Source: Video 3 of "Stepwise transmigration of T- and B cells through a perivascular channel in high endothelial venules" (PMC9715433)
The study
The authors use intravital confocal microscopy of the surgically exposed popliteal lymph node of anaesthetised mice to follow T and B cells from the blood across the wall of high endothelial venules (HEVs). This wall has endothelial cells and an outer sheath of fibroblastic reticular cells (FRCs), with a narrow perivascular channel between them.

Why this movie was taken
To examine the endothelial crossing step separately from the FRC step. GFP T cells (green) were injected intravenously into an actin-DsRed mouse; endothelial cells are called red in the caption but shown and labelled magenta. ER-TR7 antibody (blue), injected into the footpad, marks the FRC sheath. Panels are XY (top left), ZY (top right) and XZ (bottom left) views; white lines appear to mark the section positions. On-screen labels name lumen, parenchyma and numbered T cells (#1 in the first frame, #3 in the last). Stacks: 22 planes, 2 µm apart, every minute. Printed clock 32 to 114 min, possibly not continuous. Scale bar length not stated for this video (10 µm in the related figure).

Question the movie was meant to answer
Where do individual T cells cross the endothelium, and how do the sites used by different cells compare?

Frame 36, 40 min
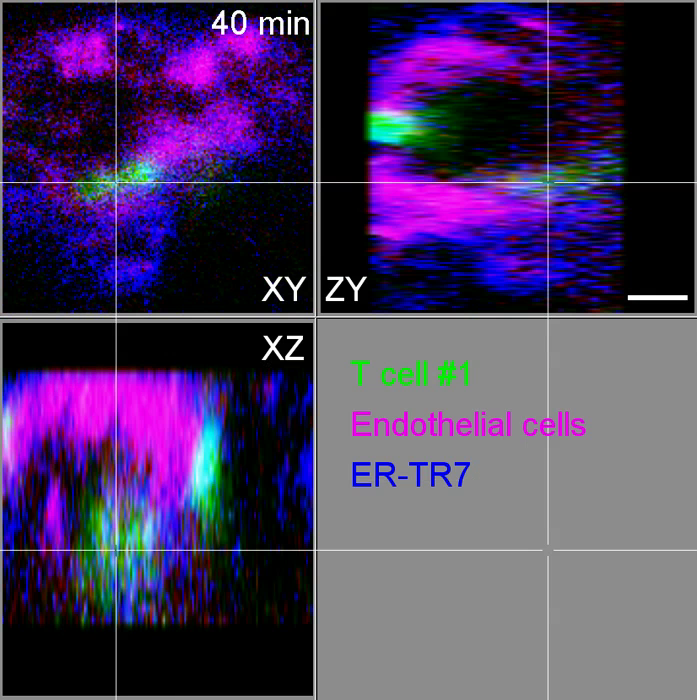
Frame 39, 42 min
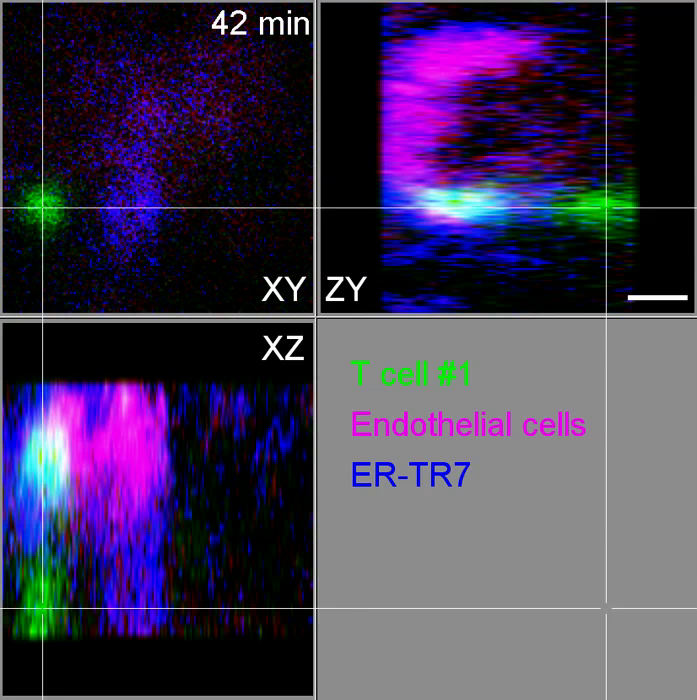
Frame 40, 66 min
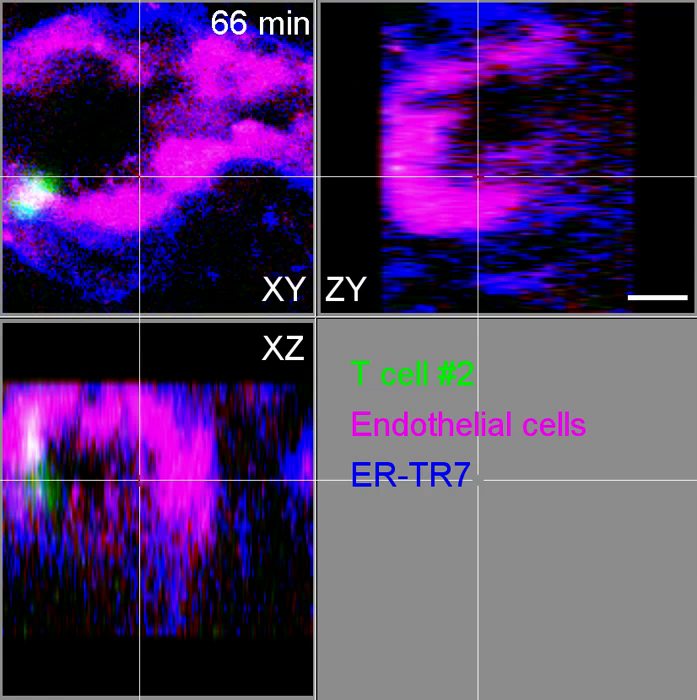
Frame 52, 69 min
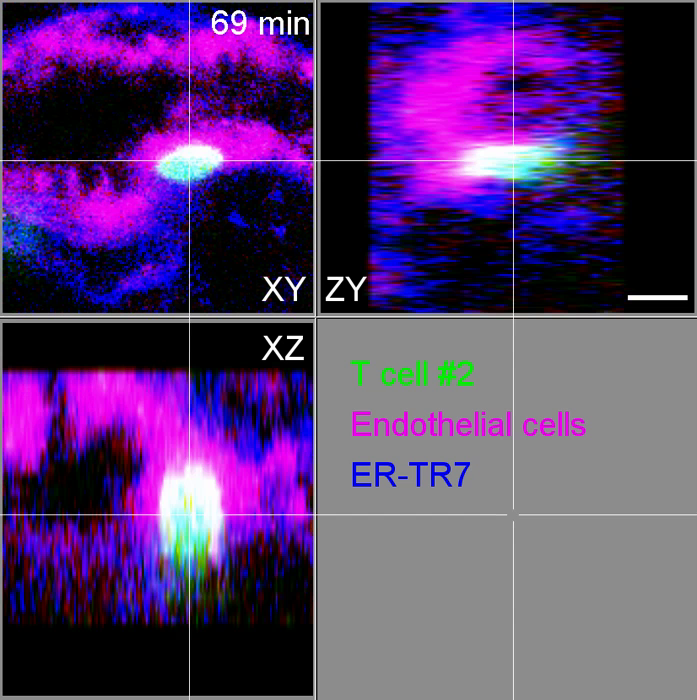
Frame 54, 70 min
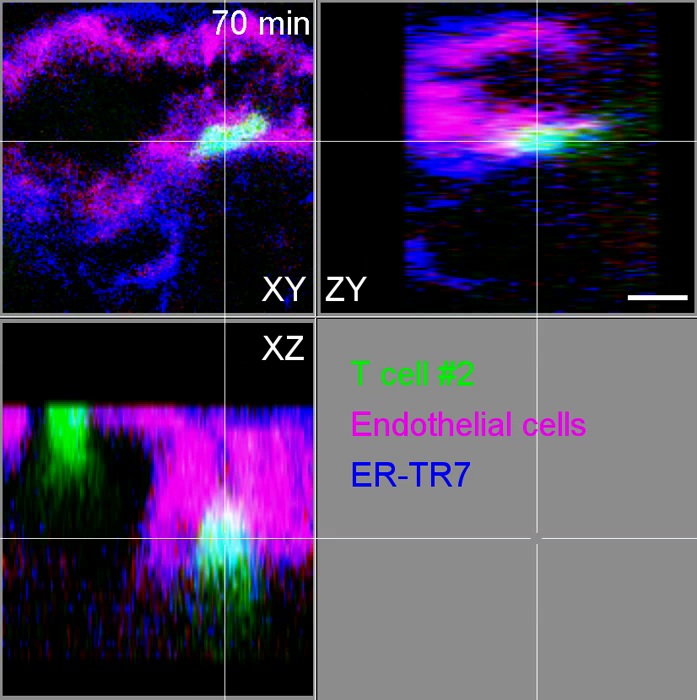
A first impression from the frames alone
Cells that share an entry site leave in opposite directions. After the shared entry, #1 crawls deeper and one way along the vessel (40-42 min), while #2 (70-72 min) and #3 (111-114 min) go deeper and the other way. Their last positions are tens of micrometres apart. The endothelial site therefore does not fix the route past the FRCs. #2 and #3 leave along a similar path, so the sheath may have its own small set of preferred exits. The exits are inferred, because both wall markers are weak at that depth.

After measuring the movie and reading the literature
Cells sharing a doorway then go separate ways
Three immune cells entered a lymph-node vessel wall at the same spot; one then moved left and two moved right, but where each finally left the wall could not be seen.

The test that matters most could not be made: none of the three cells (0 of 3) has a visible sheath crossing in this movie. What can be seen is how they start.

T cells entering a lymph node cross endothelium, crawl in a narrow channel, then cross a sheath of reticular cells. Here 3 of 3 tracked cells enter within 1.8-4.4 µm of each other. Seven minutes later #1 lies 21 µm to the left; #2 and #3, after four and eight minutes, lie 20 and 18 µm to the right. All are 14-18 µm deeper. #1 ends 45-47 µm from the others, while the wall shifts by at most 3.6 µm in frames where it can be registered. "Opposite" therefore holds in the image plane (178° and 155°), not in depth.

The suggestion that #2 and #3 share a preferred exit is not supported, although they end 9.4 µm apart. Video 1 appears to show the same vessel on the same clock, though automatic registration was only partly consistent. There #2 turns to the lower side at 73-75 min and #3 continues to the upper right at 114-116, about 39 µm or more apart in projection. #3 is ambiguous from 115 min, and parting after a common exit cannot be excluded. The sheath marker near the last positions is nearly gone (11-15 grey levels), and a colour test that separates inside from outside in Video 4, imperfectly just after crossing, is not valid here.

Two results speak against a rule. A 2:1 split among three cells is what a coin toss gives three times in four. And in the one independent movie with a shared entry, 3 of 3 B cells move the same way. The claim kept is thus narrow: at one site, in three T cells, a shared entry did not fix the first direction. Cause and exit are untested.

The source paper already contains most of this. It draws twenty T-cell tracks running both ways along what looks like this same vessel, plots tracks fanning out from a common entry, maps entry and exit hot spots at different places and reports fewer exits than entries for T cells. Fig 3A stops before most of the split. Only the pairing of cells from one entry with their later directions is left. Neutrophils show a related pattern, with preferred exits in the pericyte layer.

I score this as a correct but small observation, in substance already in the source paper. Next: pair entry and exit for each cell in the authors' tracks and test whether cells sharing an entry exit closer together than random pairs.

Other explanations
(a) Preferred exit shared by #2 and #3: they end 9.4 µm apart and 23° in angle, but appear to part to opposite sides of the vessel in Video 1. Parting after a common exit is not excluded. About 0.1.
(b) Random left/right choice: with two equal directions and three cells a 2:1 split is expected 75% of the time, all one way 25% (arithmetic). It fits Video 3 and Video 5 alike and is the null form of the best explanation; the data cannot separate them.
(c) Stage drift or reslicing: wall shift at most 3.6 µm in testable frames against about 45 µm. Below 0.03.
(d) Cells still in the channel at the last frames and later converging on one exit: not excluded by Video 3. In Video 1 #1 appears at the lower-left edge at 43-44 min, #2 at the lower side at 73-75, #3 apparently at the upper right at 115-116, which argues against it. About 0.1.
(e) Mistaken identity of #1 where it meets another cell at 41-42 min in Video 1: Video 3 follows it by section to 42 min, so its leftward direction stands; the 43-44 min points are less sure.

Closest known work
PMC9715433 (source, opened) is nearest: separate entry and exit hot spots, fewer exits than entries, tracks fanning from entry. What is left as new is only the pairing: three cells from one named entry hot spot heading 1 against 2. PMC9672103 (opened at passages): neutrophils in inflamed venules crawl beneath the endothelium to preferred pericyte-layer exits near mast cells, often more than 3 in one area; different cell and tissue, directed rather than split. PMC6303217 (abstract only): chemokines governing neutrophil sub-endothelial crawling and junction breaching.

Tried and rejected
Tests the claim needs: (1) resolved FRC crossing per cell: tried with cell colour and failed. In Video 4, cells in the parenchyma long after crossing have blue/green 0.01-0.02 against 0.6-0.8 inside, but just after crossing they still read 0.2-0.4, and in Video 3 the background is too dim at depth. (2) Exits of cells sharing an entry compared with random pairs: cannot be run, since only one such T-cell site is shown. (3) Repeat at another shared entry: Video 5 came out against it.
Registration of Video 3 to Video 1 was imperfect: green matching localised consistently for some time points and failed for others, with no clear preference for the same clock over a 12-min offset; red matching gave a stable place for most pairs with modest scores (0.5-0.7). The same-clock identity therefore rests on matching neighbours by eye and position agreement. Linking #1 to the Video 4 exit site is an unregistered lead. The first measurement crashed part way and was rerun.

